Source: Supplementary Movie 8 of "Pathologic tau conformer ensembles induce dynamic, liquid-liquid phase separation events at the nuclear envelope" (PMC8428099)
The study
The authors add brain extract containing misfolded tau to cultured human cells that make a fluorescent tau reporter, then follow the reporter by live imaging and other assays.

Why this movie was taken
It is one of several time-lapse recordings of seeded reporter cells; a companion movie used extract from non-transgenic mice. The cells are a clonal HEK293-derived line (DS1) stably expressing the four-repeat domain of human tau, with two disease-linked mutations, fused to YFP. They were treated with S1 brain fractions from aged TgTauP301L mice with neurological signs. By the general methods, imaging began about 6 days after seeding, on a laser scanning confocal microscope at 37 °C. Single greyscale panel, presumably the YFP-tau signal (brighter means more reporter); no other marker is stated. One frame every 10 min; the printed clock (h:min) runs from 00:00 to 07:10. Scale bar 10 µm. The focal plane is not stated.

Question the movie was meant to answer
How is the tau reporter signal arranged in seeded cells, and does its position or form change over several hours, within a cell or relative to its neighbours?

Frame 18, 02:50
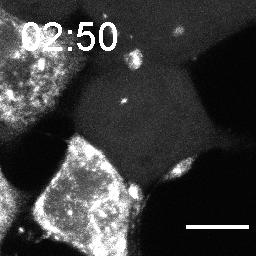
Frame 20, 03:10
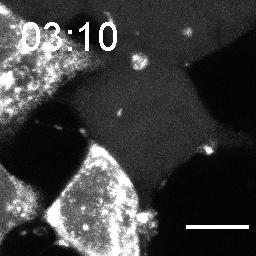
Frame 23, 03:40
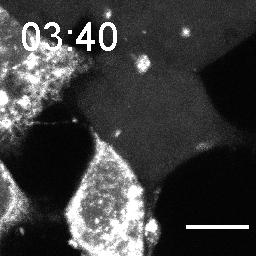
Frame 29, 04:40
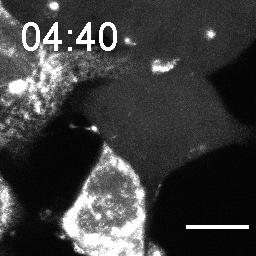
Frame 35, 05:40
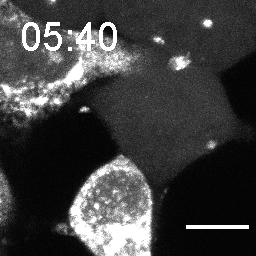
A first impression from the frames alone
Several tau dots over one faint cell become conspicuous together, while a similar punctum over the other faint cell does not grow. Frames: the soft dot of 02:50 becomes sharp and about three times brighter by 05:20. A dot near the top edge and a third between the seam body and the bright neighbour also become conspicuous between about 03:40 and 05:00. Over the other faint cell, the punctum never grows and is lost from the cell's interior after about 04:10. The notes treated mainly one dot. Inference: the upper cell may have internalised pieces that now recruit its soluble reporter, or pieces may be gathering there. A slow tilt or thickening of that cell could instead bring all the dots into focus. Its diffuse signal shows no obvious loss.

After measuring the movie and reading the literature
One tau dot brightens; others mostly move in
Of three tau dots said to brighten together over a faint cell, only one could be shown to brighten steadily, for nearly three hours, before it vanished beside a larger clump that grew at that moment; one entered from the edge of the picture and one gained signal near a joining streak and passed behind the printed clock.

The recording cannot say whether any dot lies inside the faint cell, contains that cell's tau, or changed depth; the recruitment reading needs all three. What can be checked is whether several dots brightened together. A clean, steady rise was found in one of the three named dots, in one cell.

Dot A, on the right, was already present beside the seam at 00:10. It weakened into two spots at 02:20, became one again, and rose 2.4-fold from 02:50 to 05:20. Fits that exclude clipped pixels give 2.3-fold at constant width, about 1.1 µm. At 06:10 it lost almost 90% of its signal in one frame. The neighbouring seam body, flat for the preceding eight frames, stepped up by about a quarter and stayed up. Merging is the best reading of that single event, although the body gained less than A lost and both are clipped.

The top dot entered through the field edge at 03:50, so growth cannot be tested. The dot between body and bright neighbour did gain signal, by 03:20-03:40 as a streak joined it, then passed behind the clock and was flat afterwards. The punctum over the other faint cell showed no trend before it reached the cell's edge.

Several results count against a tidy account. Nothing visible joins A during most of its rise, so coalescence explains only the beginning and end. A's rise parallels the faint cell's diffuse signal, and a small unlisted punctum tends upward with it, as a slow focus or thickness change would produce. Yet the body and the other punctum show no such rise. In Movie 9 one inclusion site varied about six-fold in amplitude, but there dimming came with broadening, whereas A kept its width. Axial movement of A is therefore the leading but unproven cause of its middle rise; recruitment is less likely.

No comparable event was seen in two other seeded movies, and no puncta in one control, by eye on 16 frames each. The paper shows stills of this movie, marks only the seam body, plots inclusion growth attributed to fusion elsewhere, and leaves nucleation in unseeded recipients open. Contact-dependent transfer with new deposits in neighbours is published, and a two-colour HEK study found induction in co-cultured recipients only with VSV-G. What is left as new is the history of one dot, with its cause untested.

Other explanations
1) Whole-cell tilt or thickening as sole cause (about 15%). For: diffuse rises about 20-30% in both faint cells; A follows it (rho 0.93). Against: body and D show no matching rise, B is flat after 04:40 while A climbs to 05:20.
2) Axial movement of A alone as main cause of its slow rise (about 45%). For: at one hand-followed inclusion site in Movie 9 the fitted amplitude ranged from 75 to 459 and flux was not conserved (identity through the dim period not certain). Against: there dimming goes with broadening (rho -0.80), while A keeps constant width through a 2.5-fold rise. A's dim, broad phase at frames 11-17 does resemble defocus.
3) Recruitment of the recipient's soluble reporter (about 20% for A, under 5% for all three). For: steady rise, constant width. Against: no test of inside/outside or source of tau; D, over the other faint cell, does not grow; no diffuse loss, though one this small would be undetectable.
4) Gain change: excluded as sole cause, cell-free background stays at 5 and B is flat while A rises.

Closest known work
Nearest outside the source: PMC7721367 (opened, passages read): DS1 and SH-SY5Y RD-YFP cells imaged every 30 min for about 3 days; contact-dependent transfer and seeding of new deposits in neighbours; the passages read give population counts, not growth of one transferred punctum. PMC8428099 (source, opened): same movie; transfer, fusion and inclusion growth reported; these dots not followed. PMC8526834 (opened, passages read): HEK Tau-GFP donors with Tau-FusionRed recipients, the two-colour test missing here; recipients were induced in co-culture only when donors expressed VSV-G, which weighs against assuming efficient conversion. PMC5096005 (search entry only, not opened): tau passing between neurons through nanotubes. Left as new: the time course of one dot and its apparent merger.

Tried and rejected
Fixed-radius tracking was contaminated by clock digits for B and mis-centred for A and D; replaced by segmentation and clip-masked fits. Phase correlation of the whole field locked near zero and was not used. The body's step was first measured with a 25-px median background that the body itself inflates; repeated with a ring background, the step held and grew. A straight-line test over frames 29-37 shows neither A nor B still rising significantly, so A's rise is essentially frames 17-33. A and D are anticorrelated over the 9 shared frames (rho -0.70, p = 0.036), against a common focus change but too few frames to lean on. Tracking all Movie 9 inclusions was dropped for one hand-seeded fit.

